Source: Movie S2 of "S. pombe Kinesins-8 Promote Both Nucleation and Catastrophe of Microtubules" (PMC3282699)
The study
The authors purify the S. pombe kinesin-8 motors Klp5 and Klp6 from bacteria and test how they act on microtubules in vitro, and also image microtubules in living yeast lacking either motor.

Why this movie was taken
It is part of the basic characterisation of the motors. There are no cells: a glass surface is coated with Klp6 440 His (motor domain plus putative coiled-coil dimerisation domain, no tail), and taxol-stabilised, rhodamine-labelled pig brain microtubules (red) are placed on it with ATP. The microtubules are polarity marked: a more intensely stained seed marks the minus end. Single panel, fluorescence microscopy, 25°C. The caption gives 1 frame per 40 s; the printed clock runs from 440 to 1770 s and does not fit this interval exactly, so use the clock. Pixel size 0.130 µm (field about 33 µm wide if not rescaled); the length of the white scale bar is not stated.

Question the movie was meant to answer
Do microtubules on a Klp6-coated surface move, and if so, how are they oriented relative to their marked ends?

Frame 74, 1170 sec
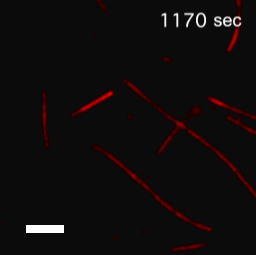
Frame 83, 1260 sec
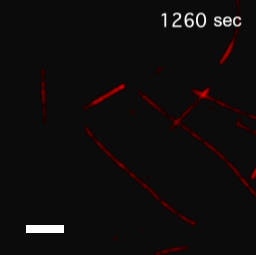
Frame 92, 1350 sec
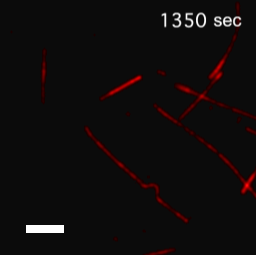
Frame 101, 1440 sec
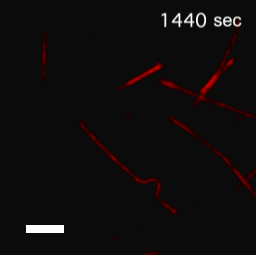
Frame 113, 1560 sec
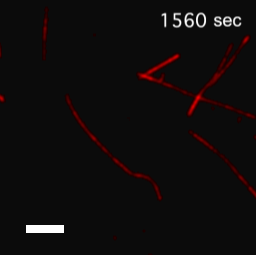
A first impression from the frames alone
A short microtubule piece glides about 1.8 µm, then stays held at one point for about 400 s, pivoting without being released or driven on. Seen: from about 1160 s the fragment takes a rod shape and moves about 1.8 µm. From about 1350 s to the end it turns through large angles, or shortens to a dot, around nearly the same spot while other microtubules glide past. Inference: an ordinary plus-end-directed motor should push a 1 µm piece off its end in well under a minute at 20-30 nm/s. A long hold with free swivelling could mean that one Klp6 reached the plus end and stayed bound there. Kinesin-8s in other work dwell at plus ends, so this could be end retention without the tail. An inactive motor or sticky spot could do the same. Against end retention, the trailing plus ends of long microtubules leave without an obvious pause, although other motors pull on those.

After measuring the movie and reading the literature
Microtubule scrap glides, then swings on one tip
On glass coated with a yeast motor protein, one short scrap of microtubule slid a little way and then, in 13 of 15 images, had a tip at nearly the same spot while its body pointed in different directions; it let go once and came back, and whether the motor, its plus-end grip or just a sticky spot held it cannot be told.

Three things the claim needs cannot be tested here: which end of the piece is held, whether the hold needs a working motor, and whether kinesin-1 would do the same. What follows rests on one piece.

The movie shows microtubules gliding on glass coated with tailless Klp6. A piece about 1 µm long glides about 1.8 µm, at first near the field's speed and then more slowly. Afterwards one tip, or the end-on dot, is at the same place in 13 of 15 images, while the body points left, up or down. A direct test puts the pivot at or near a tip: spread 0.86 px there, against 2.12 px at mid-rod, 4.33 px at the far tip, and 4.36 px for the best tip during the glide.

Two parts of the first report fail. The piece was released: in frame 101 the anchor is empty and the rod lies across a passing seed, and in the next image a tip is back. And 400 s is unsafe. Images change every third frame, and clock speeds near 26 nm/s disagree with 87 nm/s in Table 1, so the hold could be about a third as long. The still speck seen earlier has the brightness of the later dot and may be the same piece already held, or one joined by another particle.

Does Klp6 grip the plus end? It cannot be told. Brightness does not mark the ends. The paper says Klp6 440 dimers are non-processive, though teams on beads dwell 42±24 s at plus ends. The trailing tip of one long microtubule never paused in 40 intervals, weak evidence against.

The Klp5 movie gives mixed evidence. Two of two short pieces swing once about a trailing tip, but neither shows the long turning hold: one is lost and the other lies at a nearly fixed angle afterwards. The trailing-tip swings fit plus-end retention as well as simple loss of the other contacts.

The best account is a local surface contact left holding a piece too short for a motor team. That the same spot regained the piece, and that another particle had stopped near it, favour a property of the site. This is inference. Filaments pinned at one end that fluctuate are modelled (PMC12056559), and kinesin-8 end dwells are tabulated. One event with an unknown end and clock adds little. Polarity-marked short pieces, faster imaging, and no-ATP and kinesin-1 controls would decide.

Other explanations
1. Klp6 kept at the plus end (probably a team), about 15-20%. For: tip pivot; multi-motor Klp6 440 beads dwell 42±24 s at plus ends; both Klp5 pieces swing about the trailing tip. Against: held end unknown (half-to-half brightness 0.89-1.20 and reversing; the step 89-92 allows either end); hold broken at 101; no pause of the one long trailing tip followed.

2. Sticky spot or dead motor alone, about 35%, included in the best explanation. For: same coordinate regained after release; nearby particle earlier. Against: nothing decisive; no inactive-motor control.

3. Entanglement with passing microtubules as the sole cause, about 10%. For: contact in 101, 104, 107-113, 119, 122, and release at 101 coincides with a passing seed. Against: the tip is at the anchor with no neighbour touching in 92-98 and 125-134.

4. The rod is the speck joined by a landed particle rather than one microtubule, about 15%. For: total signal doubles between 71 and 74 (723 to 1479); a particle was nearby in 62-65. Against: it later switches between dot and rod with the same brightness and length. This affects what the piece is, not the swing.

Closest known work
Nearest: PMC3282699 (source, opened): same construct and microtubule type; tailless Klp6 teams on beads dwell about 42 s at plus ends. Differs: bead on a fixed microtubule, known end, no swivel.

PMC12056559 (opened): simulations of filaments pinned at one end but free to turn on motor surfaces, including 1 µm filaments, with a random-fluctuation regime. Same geometry; generic motors, no experiment here.

PMC6359247 (opened): kinesin-8 review; table of end dwells (Kip3 36-38 s, Klp6 42 s, Kif18A about 55 s).

PMC3213134 (opened): tail of Kif18A needed for processivity and plus-end accumulation in cells.

PMC9300613 (opened): Candida Kip3 motor domain; describes a proposal of prolonged binding at curved plus ends.

PMC7957795 (opened): no match.

What is left as new: only that one short piece on Klp6 440 turned about a tip with a release and return. Swivelling about single contacts is long-established; the paper's refs 50 and 51 were not opened.

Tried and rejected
Held end by brightness: ratio near 1 and reversing. Drift: fixed speck stays within about 0.65 px. Second reference speck at (211,107): contaminated by a passing microtubule. Speck near (129,115): wanders several px, too faint to resolve as a rod. Automatic tips for 107-113 and 119 in a check caught neighbours; 107-113 re-measured in a check (x 162-163, y 72.0-73.25), 119 by eye only. My earlier reading that the Klp5 pieces repeat the whole behaviour was dropped after the tip fits in a check: they swing once, and piece B then stops turning.

